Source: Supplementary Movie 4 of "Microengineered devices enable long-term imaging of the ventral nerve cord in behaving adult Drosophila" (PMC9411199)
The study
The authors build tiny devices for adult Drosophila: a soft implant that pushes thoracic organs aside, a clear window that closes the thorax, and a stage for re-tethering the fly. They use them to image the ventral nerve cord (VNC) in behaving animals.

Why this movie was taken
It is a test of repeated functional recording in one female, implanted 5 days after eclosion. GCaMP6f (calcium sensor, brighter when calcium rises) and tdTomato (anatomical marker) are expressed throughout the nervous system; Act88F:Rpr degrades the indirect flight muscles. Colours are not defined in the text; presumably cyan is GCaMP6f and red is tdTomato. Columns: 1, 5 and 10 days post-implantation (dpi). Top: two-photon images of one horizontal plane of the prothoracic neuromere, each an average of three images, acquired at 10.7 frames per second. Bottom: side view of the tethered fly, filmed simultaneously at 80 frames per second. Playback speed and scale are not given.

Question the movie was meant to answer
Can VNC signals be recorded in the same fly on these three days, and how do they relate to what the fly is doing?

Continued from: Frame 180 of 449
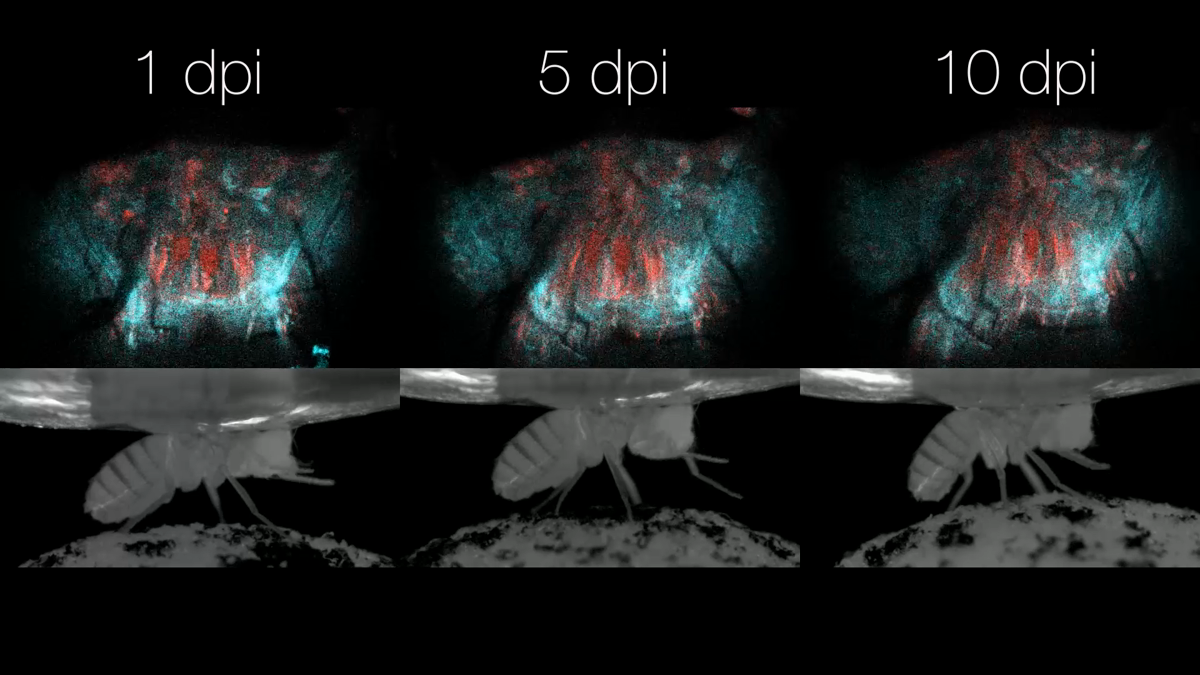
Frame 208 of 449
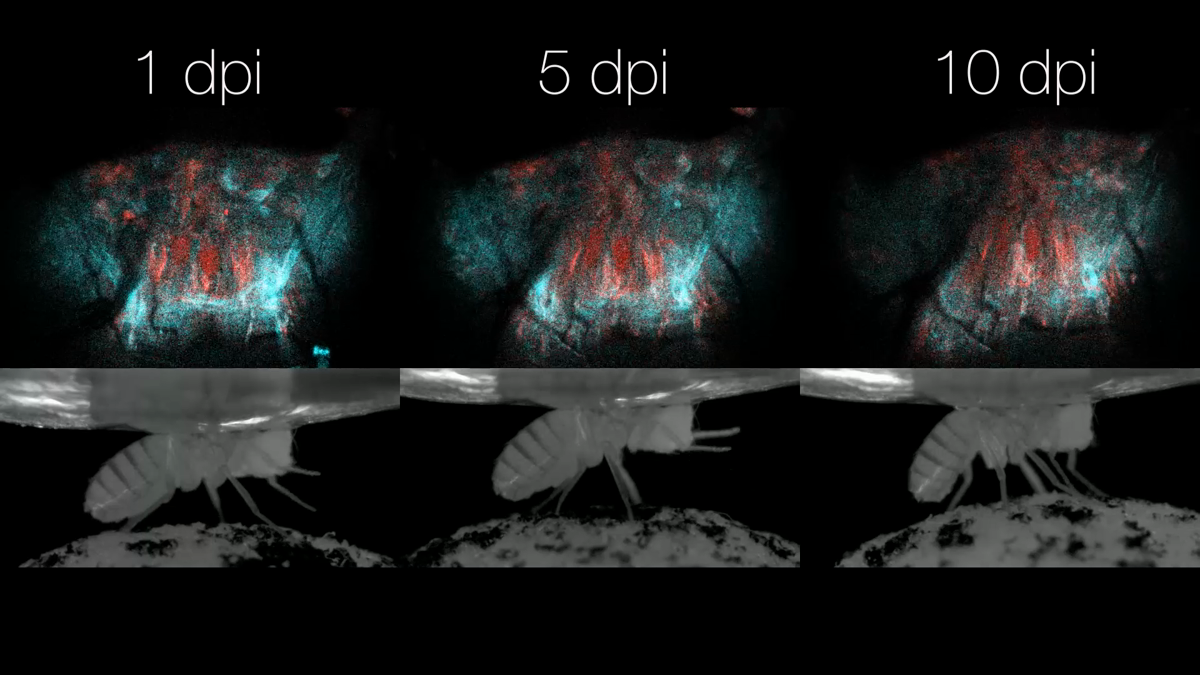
At 10 dpi the fly stops foreleg grooming and stands, and prothoracic calcium falls with it. The forelegs extend once more, then sink in steps toward the ball and end apart, apparently planted. GCaMP6f beside the tract ends on the brighter side shrinks from a broad patch to a compact core, losing about a fifth, while the lateral neuropil loses nearly a third and the opposite patch dims too. The tdTomato tracts stay as bright, so the gradual fall fits lower calcium as rhythmic motor drive and leg-contact feedback wane; the remaining core may reflect postural drive, load feedback or simply higher sensor expression.

At 5 dpi the forelegs work low beside the turned head, then rise as the head returns upright, consistent with head turning being part of grooming. Lateral neuropil dims modestly while the tract-end patches stay bright. At 1 dpi the forelegs make larger strokes again, and GCaMP6f completes its recovery: lateral neuropil and the anterior process brighten by 10 to 20%, the tract-end patches by a few percent. The tdTomato tracts keep their brightness, so this is probably calcium returning with vigorous leg movement.

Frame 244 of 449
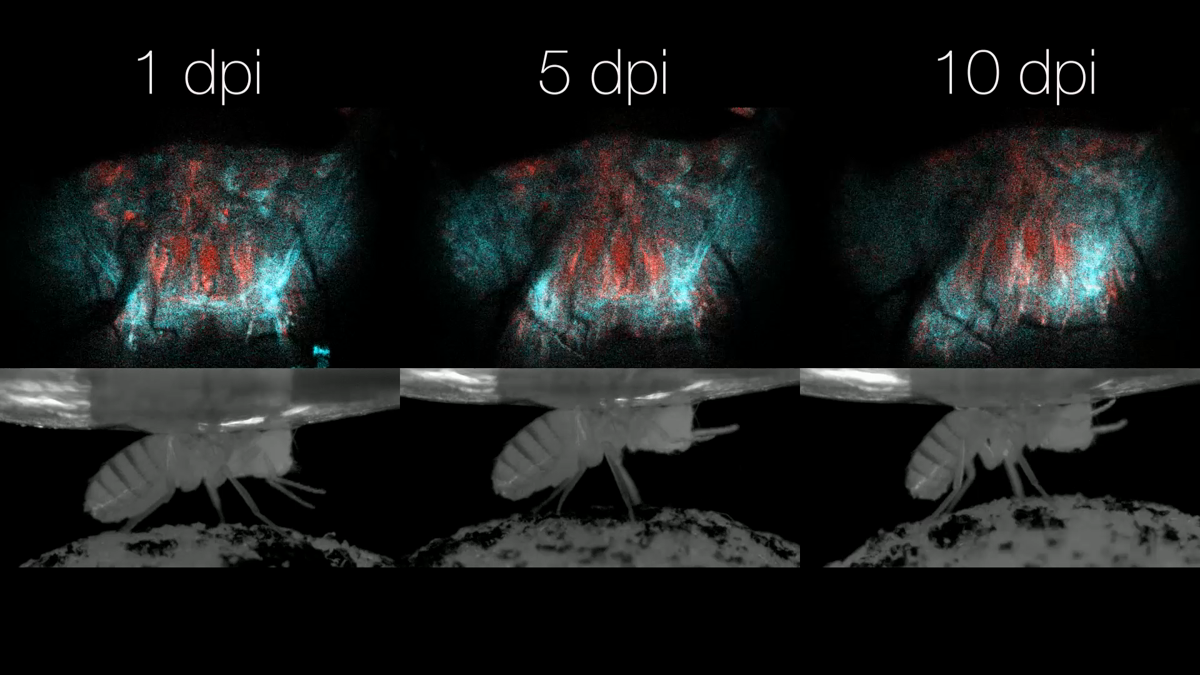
At 10 dpi the fly goes from standing to renewed foreleg movement, and prothoracic calcium surges with the change. During stance, GCaMP6f stays confined to the compact core beside the tract ends, and briefly lifting and lowering one foreleg barely alters it. The fly then shifts its middle and hind legs on the ball and quickly raises both forelegs to head height. GCaMP6f now fills the neuropil on the brighter side, with a weaker rise in the opposite patch. Descending commands, motor drive and proprioceptive feedback probably converge here; the labelling cannot separate them. The tracts and tissue edge shift somewhat, but such a large rise after a flat baseline is probably mostly calcium. It strengthens the link between this population and vigorous foreleg movement over stance.

At 5 dpi the head turns again while the forelegs work low beside it, then returns upright as they extend; tract-end patches stay bright while lateral neuropil dims. At 1 dpi strokes continue as the connecting band and anterior process dim, so activity varies within the bout.

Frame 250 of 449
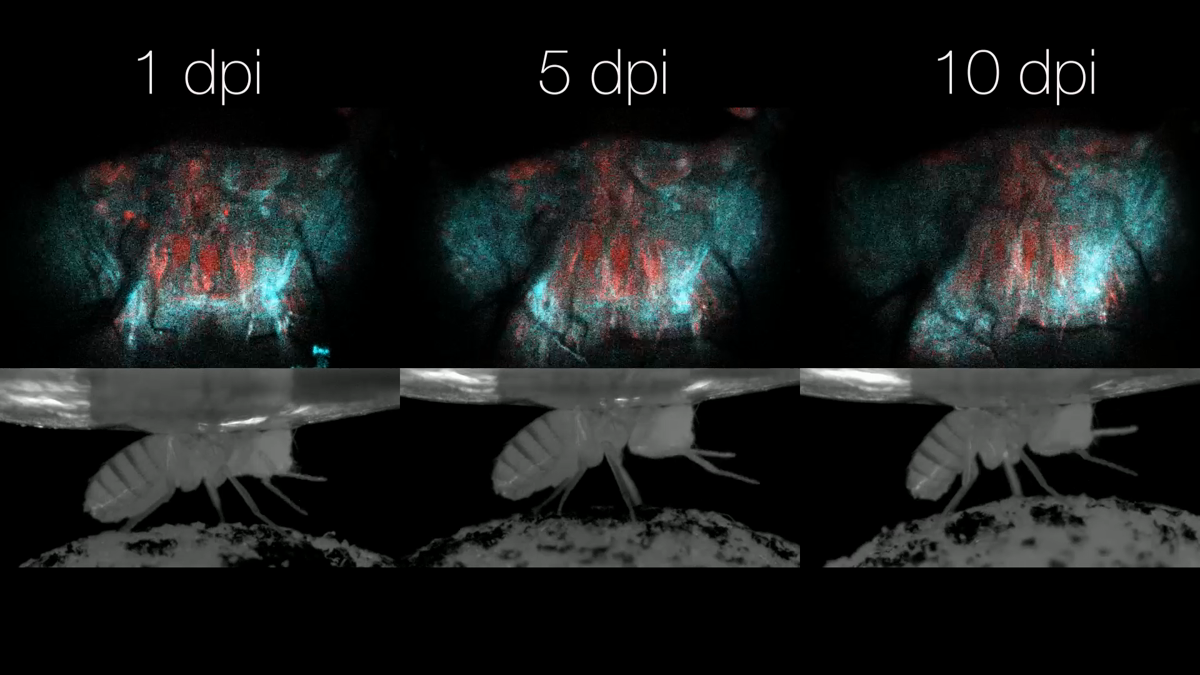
At 10 dpi the calcium surge persists and spreads as the fly moves from head-level contact to foreleg strokes out in front, so it is not just a brief response to raising the legs. The forelegs stay high against the head, come together, then quickly separate, one reaching forward and the other dropping lower, while the hind legs stay planted. GCaMP6f extends from the patch beside the tract ends into the lateral neuropil on that side, and the patch across the midline strengthens as the legs come together. Recruitment of both halves would suit a bilateral grooming movement, with calcium outlasting each stroke. However, the tdTomato tracts blur and the furrows shift, so part of the spread may be a change of plane.

At 5 dpi the forelegs swing down from head level and separate as the head changes pose. The tract-end patches stay active, but the tissue shifts here too, making small changes in brightness hard to assign to calcium. At 1 dpi, small foreleg movements bring little change.

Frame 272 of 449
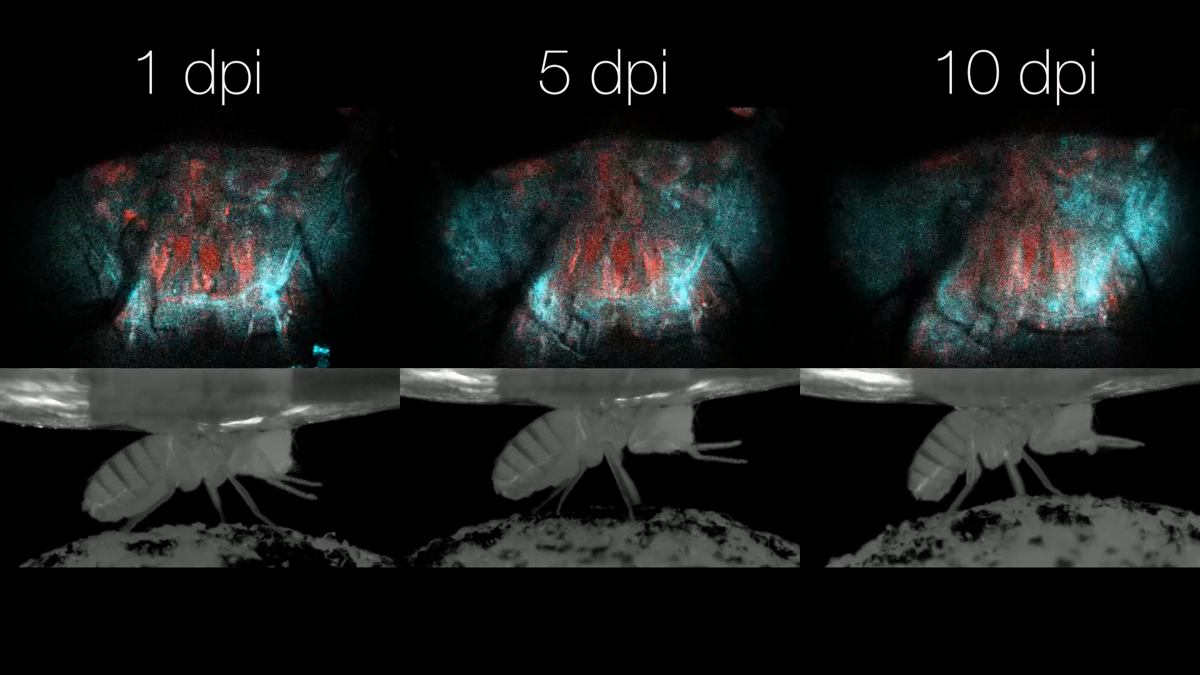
At 10 dpi the fly keeps rubbing its forelegs in front of the head, and prothoracic calcium moves from the tract-end region to the lateral neuropil. The forelegs draw in briefly, extend together, separate, drop and come level again, while the other legs stay planted. GCaMP6f beside the tract ends on the brighter side holds through the first strokes, then narrows to a streak as the opposite patch fades. The lateral neuropil on the brighter side climbs steadily throughout, by about 40% since the start of these strokes, and is still rising as the forelegs come up close together. Different neurons may be engaged at different grooming phases, or the tract-end population may simply be losing drive. The furrows change shape late in the interval, but a rise spread over so many strokes is probably mostly calcium, building up more slowly here than beside the tract ends.

At 5 dpi, the tract-end patches blur during a tissue shift, then sharpen as the tracts return, so that dip was probably movement rather than calcium. They stay active as the forelegs separate and rejoin. At 1 dpi the forelegs sink lower as they stroke, and the lateral neuropil and tract-end patches dim by roughly 5 to 10%.

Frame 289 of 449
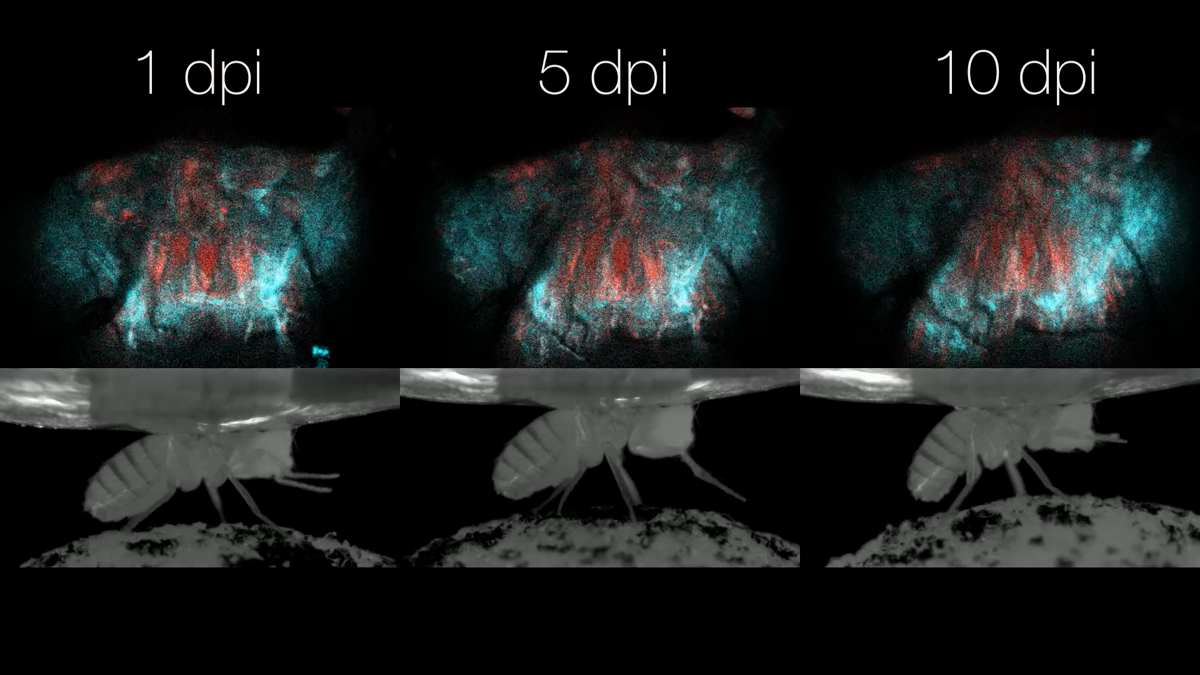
At 10 dpi another grooming cycle recruits prothoracic neuropil beyond the lateral region that was already active. The forelegs rise to head height, separate, drop together in front, then draw back close to the head. GCaMP6f strengthens in a compact patch of the connecting band as they drop, and it stays bright through the return, when neuropil across the midline also brightens. This order suggests one-sided activity becoming more bilateral, perhaps through commissural neurons or touch feedback from both legs. The tdTomato tracts move little when the band first brightens, favouring calcium there; a clear tissue shift afterwards makes the later rise less certain. The tract-end region is therefore re-engaged after its earlier narrowing, rather than simply losing drive.

At 5 dpi the forelegs come together, then reach down toward the ball as the head changes pose, with little change in lateral or tract-end GCaMP6f. At 1 dpi the forelegs lift and their strokes grow larger, and lateral neuropil brightens by about a quarter, with the tract-end patches and connecting band rising too. A nearby tdTomato spot fades and the tissue shifts for a few images, so the size is uncertain, but the direction fits stronger leg drive.

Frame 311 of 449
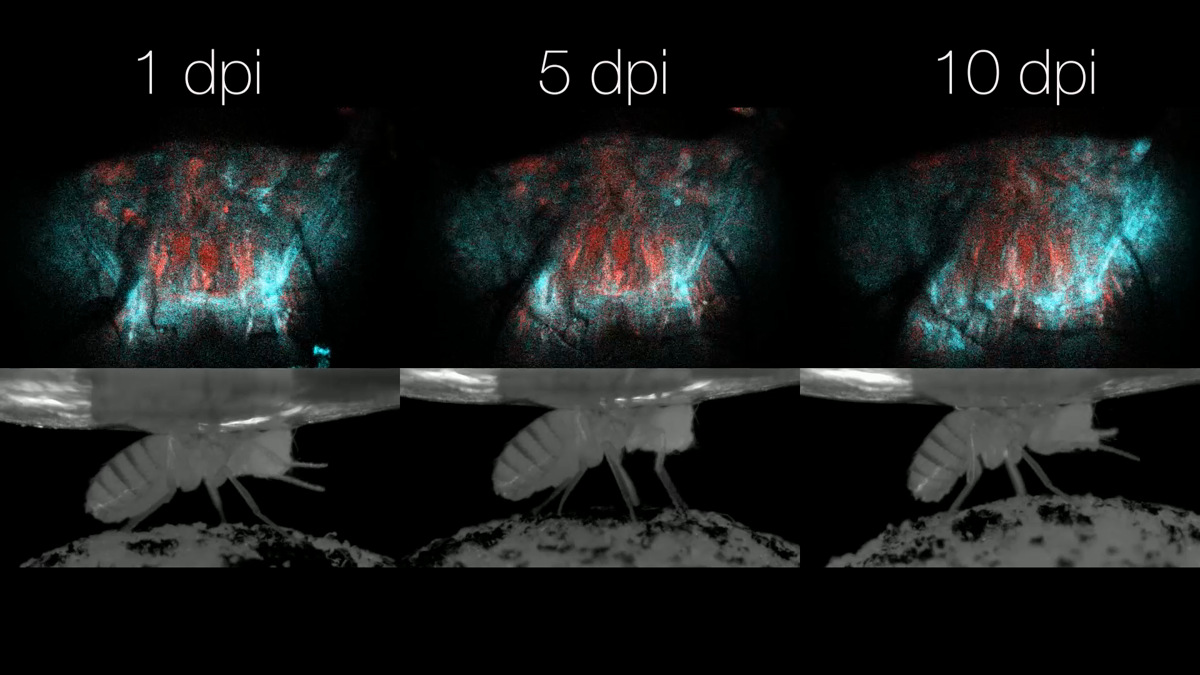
At 5 dpi the fly breaks off foreleg grooming and appears to put a foreleg down, and prothoracic calcium falls. The head first returns upright while the forelegs work out in front, separating and lifting; the visible foreleg then bends and drops steeply to the ball. Lateral GCaMP6f fades on both sides during the last strokes, by a quarter to a third. By the time the leg is down, the broad tract-end patches are shrinking toward a compact core and fine streaks, though they have lost far less than the lateral neuropil. This resembles the earlier stop at 10 dpi, so lower activity in stance now appears again, probably as rhythmic motor drive and touch feedback wane. The midline tracts slide slightly and anterior tdTomato spots sharpen as posture changes, so a small depth change may exaggerate the drop.

At 10 dpi the forelegs keep cycling between the head and extension, and the tract-end patches and lateral streak stay bright. At 1 dpi vigorous strokes continue with the tract-end patches and connecting band active; lateral neuropil fluctuates without a lasting change.

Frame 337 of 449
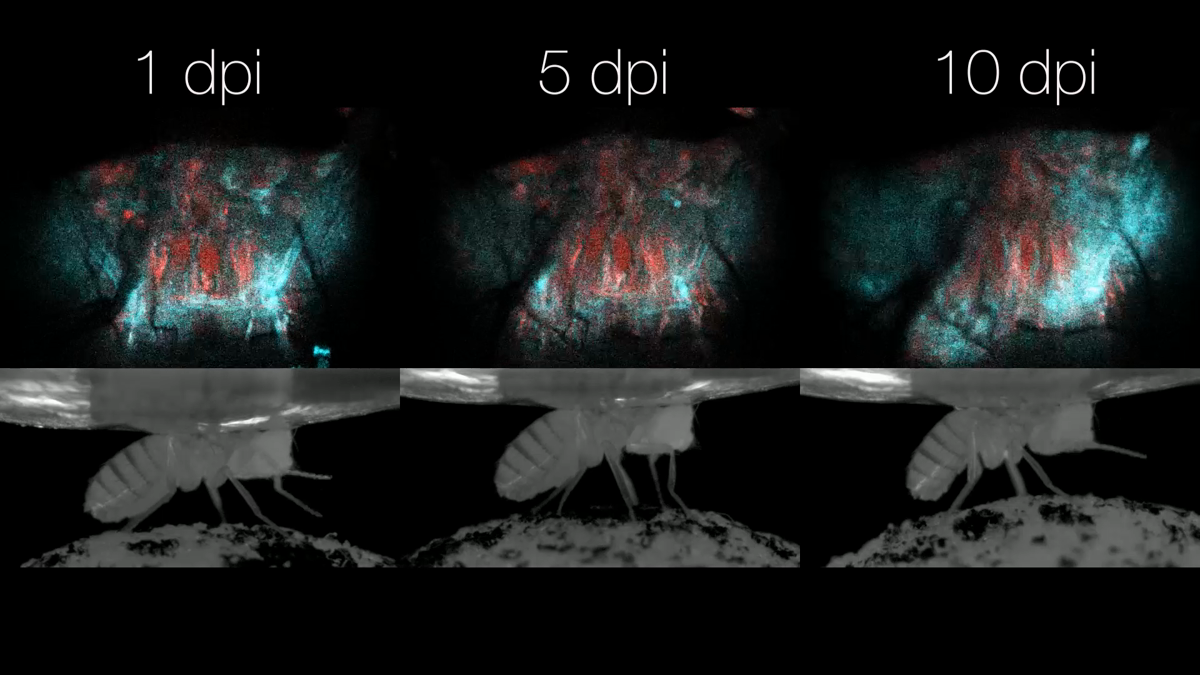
At 5 dpi the second foreleg comes down too, the fly stands, and prothoracic calcium keeps falling, so the earlier drop was not a momentary dip between strokes. Lateral GCaMP6f loses another fifth or more, and the tract-end patches, which lagged before, now lose about 13% and contract to compact cores. The tissue has settled in its new position once both forelegs are planted, so the continuing fall is probably calcium. The residual signal could be postural drive, load feedback or higher resting sensor signal.

At 10 dpi foreleg rubbing continues: the legs rise from a low position, alternately come together and separate in front of the head, then swing down together. GCaMP6f changes little through most of these strokes, then surges beside the tract ends on the brighter side during the downswing, spreading forward along the adjoining neuropil. The patch across the midline does not rise with it, suggesting strongly one-sided recruitment, perhaps from extra motor drive or leg feedback. The tissue edge and furrows shift at that moment, so a change of plane may enlarge the surge.

At 1 dpi the forelegs separate again and one reaches lower, as the connecting band dims modestly.

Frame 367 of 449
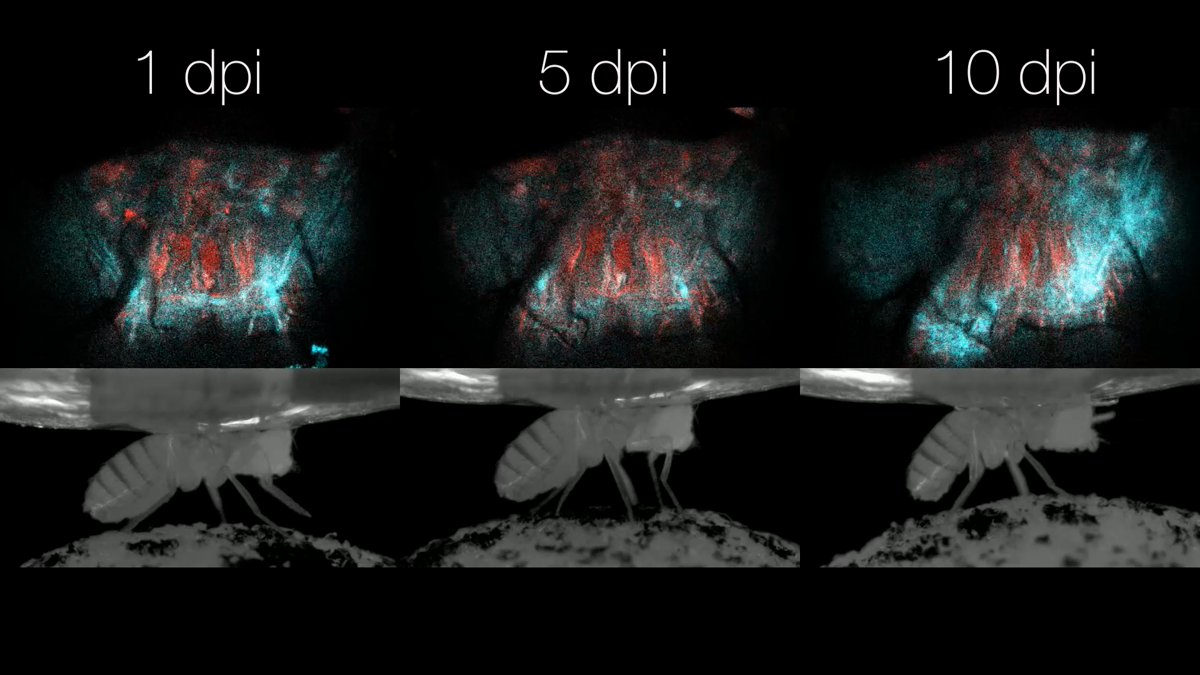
At 10 dpi the prothoracic activity goes from one-sided to bilateral as foreleg grooming continues. The forelegs rise from extension, separate, fold high against the head, swing down and out in front again, then return to the head, while the other legs stay planted. GCaMP6f stays high beside the tract ends on the brighter side. The patch across the midline, which had not joined the last surge, brightens steadily by about half through the downswing and return, along with a compact spot next to it. The tdTomato tracts and furrows largely hold their places, so this is probably calcium building over several strokes. Commissural input, or motor drive and touch feedback from the second foreleg, could recruit that side late, as in the earlier grooming cycle.

At 1 dpi the forelegs lower in steps, one ending near the ball; lateral neuropil dims by about a fifth and the tract-end patches and connecting band by less, perhaps as grooming winds down. At 5 dpi the fly still stands: lateral calcium is near its floor, but the tract-end patches lose another 12% or so, too slowly to be only the sensor's decay, so drive to those neurons probably winds down gradually.

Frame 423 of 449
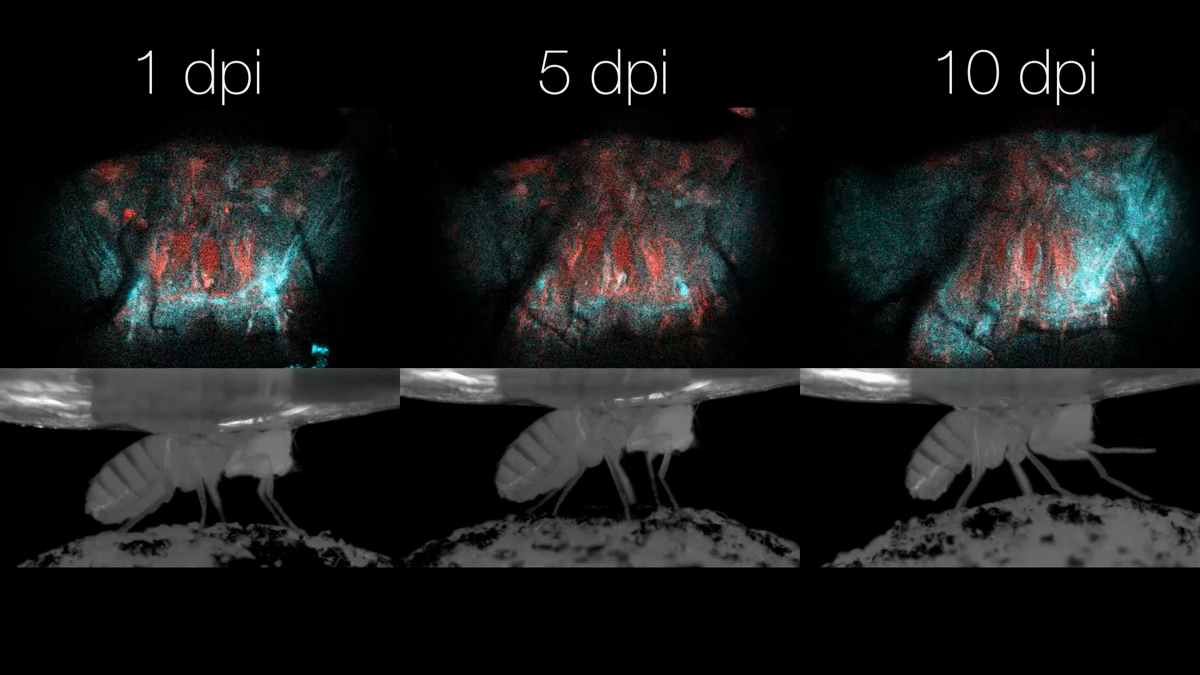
At 10 dpi the bilateral calcium rise recedes as the fly goes from head contact to foreleg strokes out in front. The forelegs stay high against the head for most of the time at first, swing out together, then separate and work extended, probably rubbing. GCaMP6f remains bright in the patch across the midline until after the swing, around the largest leg movements, then fades over the extended strokes, while the brighter side narrows more slowly toward its tract-end core and adjoining streak. The tdTomato tracts shift in mid-interval but end close to where they began, so most of this is probably lower calcium as drive to the second side wanes.

At 1 dpi grooming appears to stop: after one last lift, the forelegs go down to the ball, and the legs then take up new positions, as in a postural step. Lateral neuropil and the anterior process dim by roughly a tenth more, while the connecting band and one tract-end patch stay bright. Stance therefore lowers calcium here too, mostly in lateral neuropil and less than in the other sessions. At 5 dpi standing persists; lateral calcium is flat, but the tract-end patches lose another 10 to 20%.

